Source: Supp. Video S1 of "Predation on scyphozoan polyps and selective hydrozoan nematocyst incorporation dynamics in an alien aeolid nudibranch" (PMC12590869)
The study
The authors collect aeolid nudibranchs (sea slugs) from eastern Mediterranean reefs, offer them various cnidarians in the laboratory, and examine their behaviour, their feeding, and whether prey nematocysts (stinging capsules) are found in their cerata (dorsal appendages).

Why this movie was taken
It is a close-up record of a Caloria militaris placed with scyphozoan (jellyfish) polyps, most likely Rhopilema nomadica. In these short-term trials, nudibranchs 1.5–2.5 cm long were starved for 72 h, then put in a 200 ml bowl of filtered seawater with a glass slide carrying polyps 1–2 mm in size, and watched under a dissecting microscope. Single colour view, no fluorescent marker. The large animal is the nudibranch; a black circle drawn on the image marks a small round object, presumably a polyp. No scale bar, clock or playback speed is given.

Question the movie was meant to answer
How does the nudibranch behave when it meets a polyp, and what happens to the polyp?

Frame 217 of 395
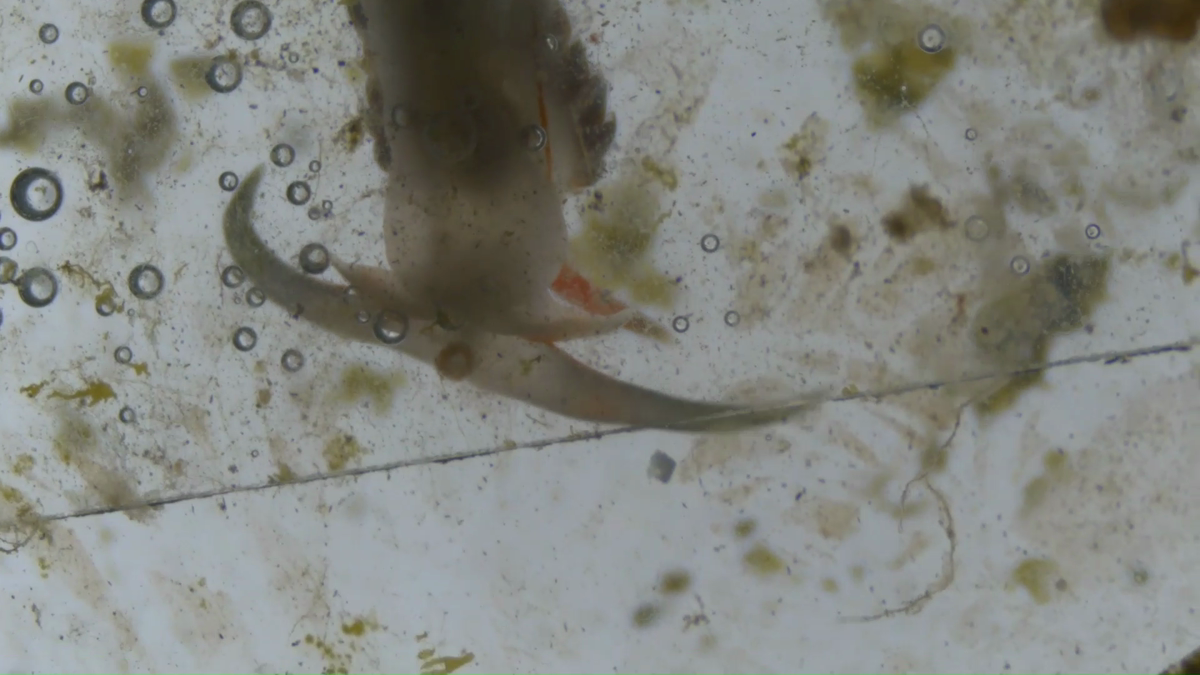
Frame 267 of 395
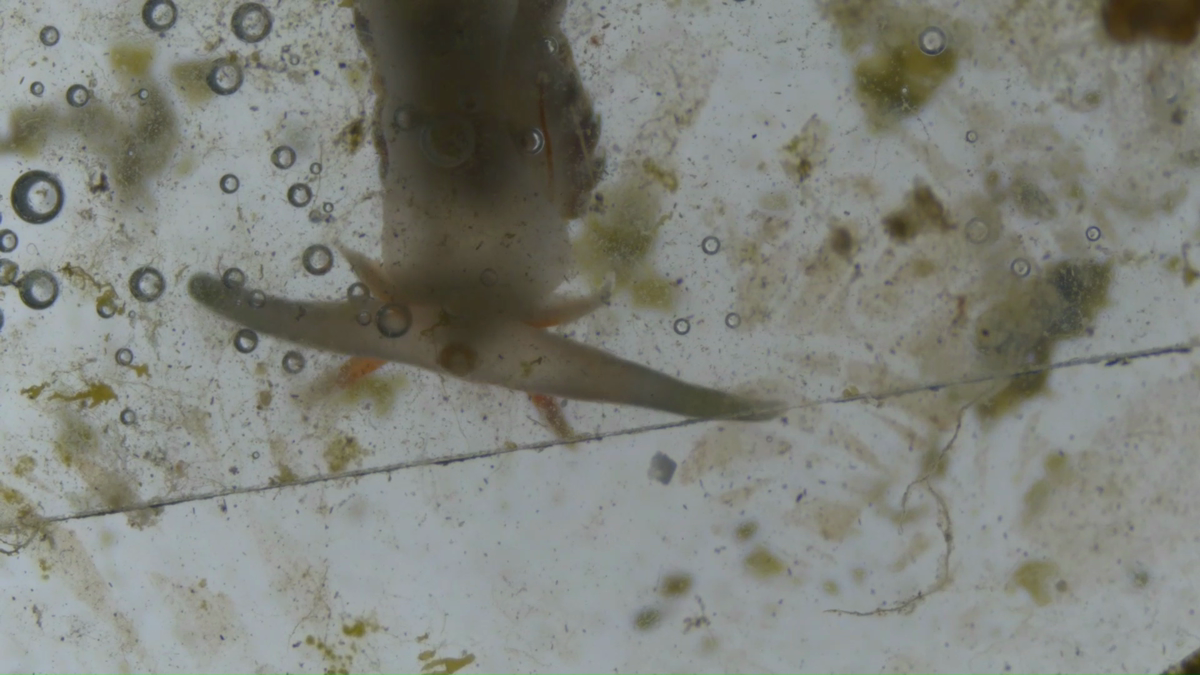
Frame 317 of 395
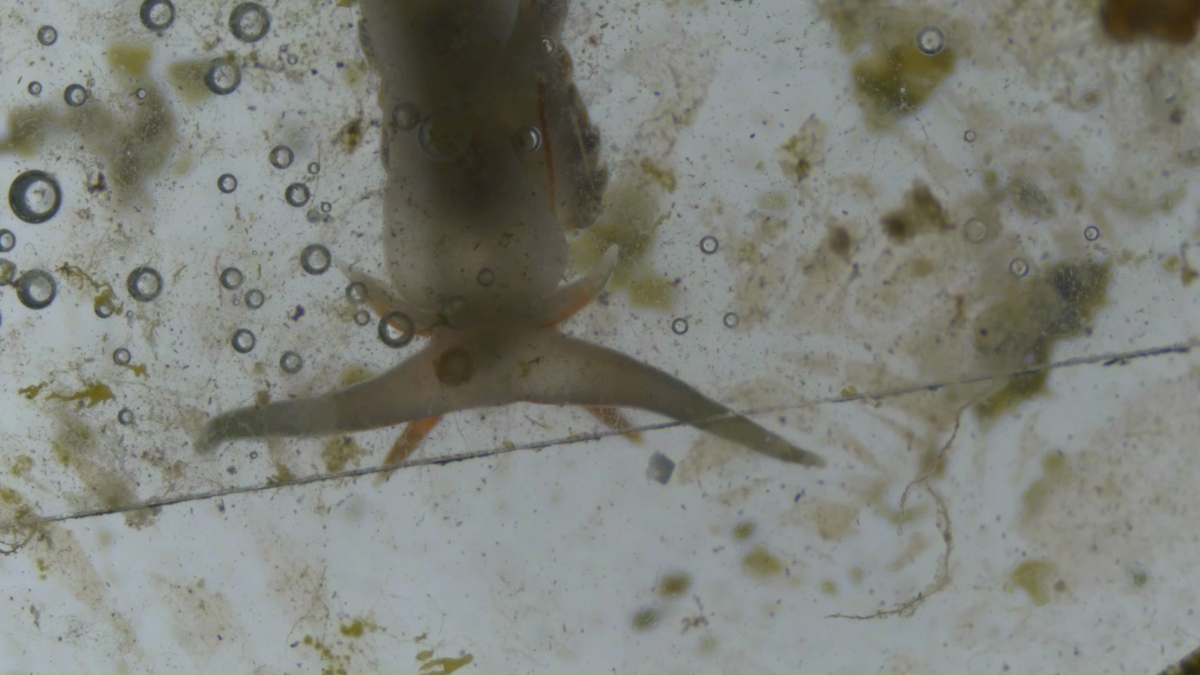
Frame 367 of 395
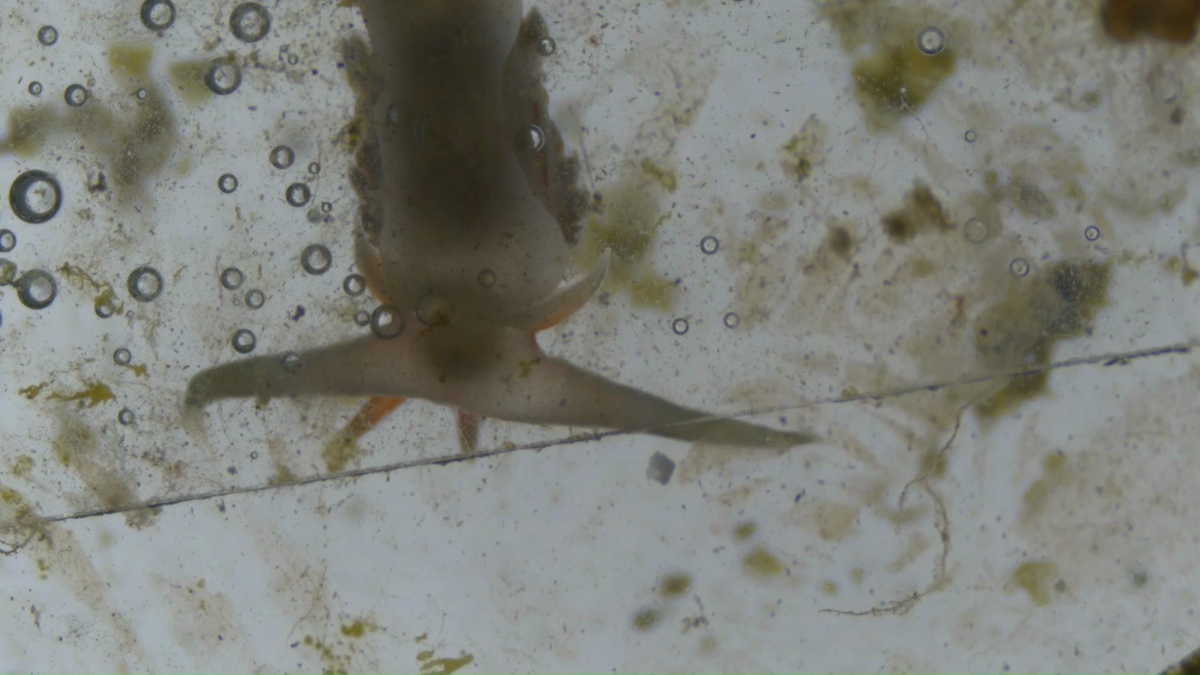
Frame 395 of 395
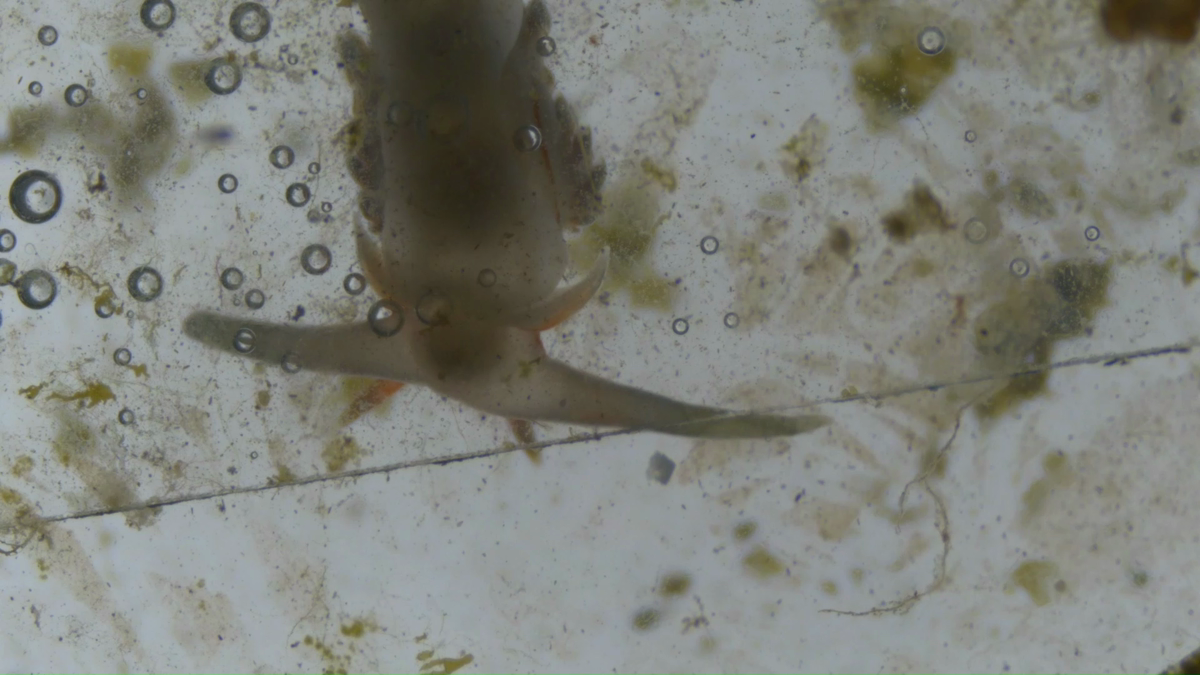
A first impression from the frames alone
The polyp disappears from one side within about five frames, after a dark mass builds up beside it. Frames: the polyp's rim and paler centre are visible at 338. By 349 a blurred dark mass occupies the site, and the earlier notes place the loss at 343-347, starting on the side nearest the head's midline and leaving a small speck. The polyp lies between the viewer and the animal's underside, so the head should not simply hide it. Inference: the everted mouthparts grip and pull off a scyphozoan polyp very quickly after a long wait. This is the direct answer to the trial's question. Jaws and radula are not visible.

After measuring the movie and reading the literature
Sea slug swallows a jellyfish polyp abruptly
After its head had lain over a jellyfish polyp for more than a hundred frames, the polyp vanished at the sea slug's mouth within about five video frames, which fits the quick swallowing that the authors themselves describe.

What could not be tested comes first. The slug's head still covers the site in the last frame, so the bare glass is never seen; there is no side view or gut check; and neither of the other two movies has a readable end point. Everything below rests on one polyp and one animal.

The slug settles with its head over a ring-shaped polyp from about frame 217. The polyp is intact to 342, fills in and distorts at 343-344, is a smaller shifted remnant at 345-346, and is gone from 347. Fitted radius goes from about 20 px to 12-13 px to 4-5 px, the last being a small speck.

A dark shape builds up behind the polyp before this, so I asked whether darkness alone could hide it. In all 14 earlier frames with equally dark surroundings the full ring was still found; in 0 of 49 frames from 347 on was it found. The control covers only overlapping brightness. The fit missed the ring in 18 of 123 earlier frames; those I could inspect had bright tentacle edges. A colour measure was unreliable and is not used. There is no splice at 343-346 and no drift. The edge nearest the dark shape does fade first, but it was the fainter edge already.

The best reading is that the mouth engulfed the polyp's cup. The disappearance is seen; mouth contact, swallowing and the way the cup came free are inferred. A contracted polyp hidden beneath the mouth remains possible. The first reader's everted mouthparts that grip and pull go beyond the picture.

One detail went against my earlier reading. The speck is not something newly left by the event: a bump is already visible there at frames 236 and 272-286, beside the cup. It may be the stalk or base, uncovered when the cup tilted, or debris on a filament that runs past it.

The paper already reports the behaviour: C. militaris raises its head, engulfs the R. nomadica polyp from the top, eats the goblet within seconds and leaves the stalk, with three of four animals seen feeding. Figures 1-3 do not show ingestion. The supplement's text lists all three videos as feeding records; its figures could not be displayed. Prey identity in this file is uncertain. Of papers opened, only the source is close; a Berghia study concerns group predation on anemones.

The event is real, ordinary and what the movie was made to show. The stepwise course of one event is all that is left as new.

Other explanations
(1) Polyp still present, contracted or covered under the mouth (about 10%). For: the animal never leaves and polyps contract when touched. Against: it lay in front of the animal and stayed visible in equal darkness; 0 of 49 later frames show it. (2) Detached and displaced, not eaten (about 2%). For: it shifts at 345. Against: no free polyp seen. (3) Splice, drift or focus (under 1%): checks speak against. (4) For the speck only: debris on or near the filament (about 40%). For: it predates the event and lies along the filament.

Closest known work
PMC12590869 (opened, the source): same predator, same trial, same rapid engulfing with stalk left. Left over: only the frame-by-frame course of one event. Through its discussion only: Cratena pilata recoils from yet eats Chrysaora polyps; Coryphella verrucosa feeds on scyphozoan polyps. PMC12057695 (opened, passages searched): Berghia preying on sea anemones in groups; the passages returned do not describe ingestion of a single polyp. Five searches gave nothing closer.

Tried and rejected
Red-minus-green area as polyp size: rejected, it follows background brightness. Speck as a new remnant made at the event: rejected, visible earlier; a first registration by glass debris locked onto the wrong place and was discarded, so a check registers early frames by the polyp itself. Splice or duplicate frames: none. Same event in MOESM1 and MOESM2: end point hidden. Seconds: not computed.

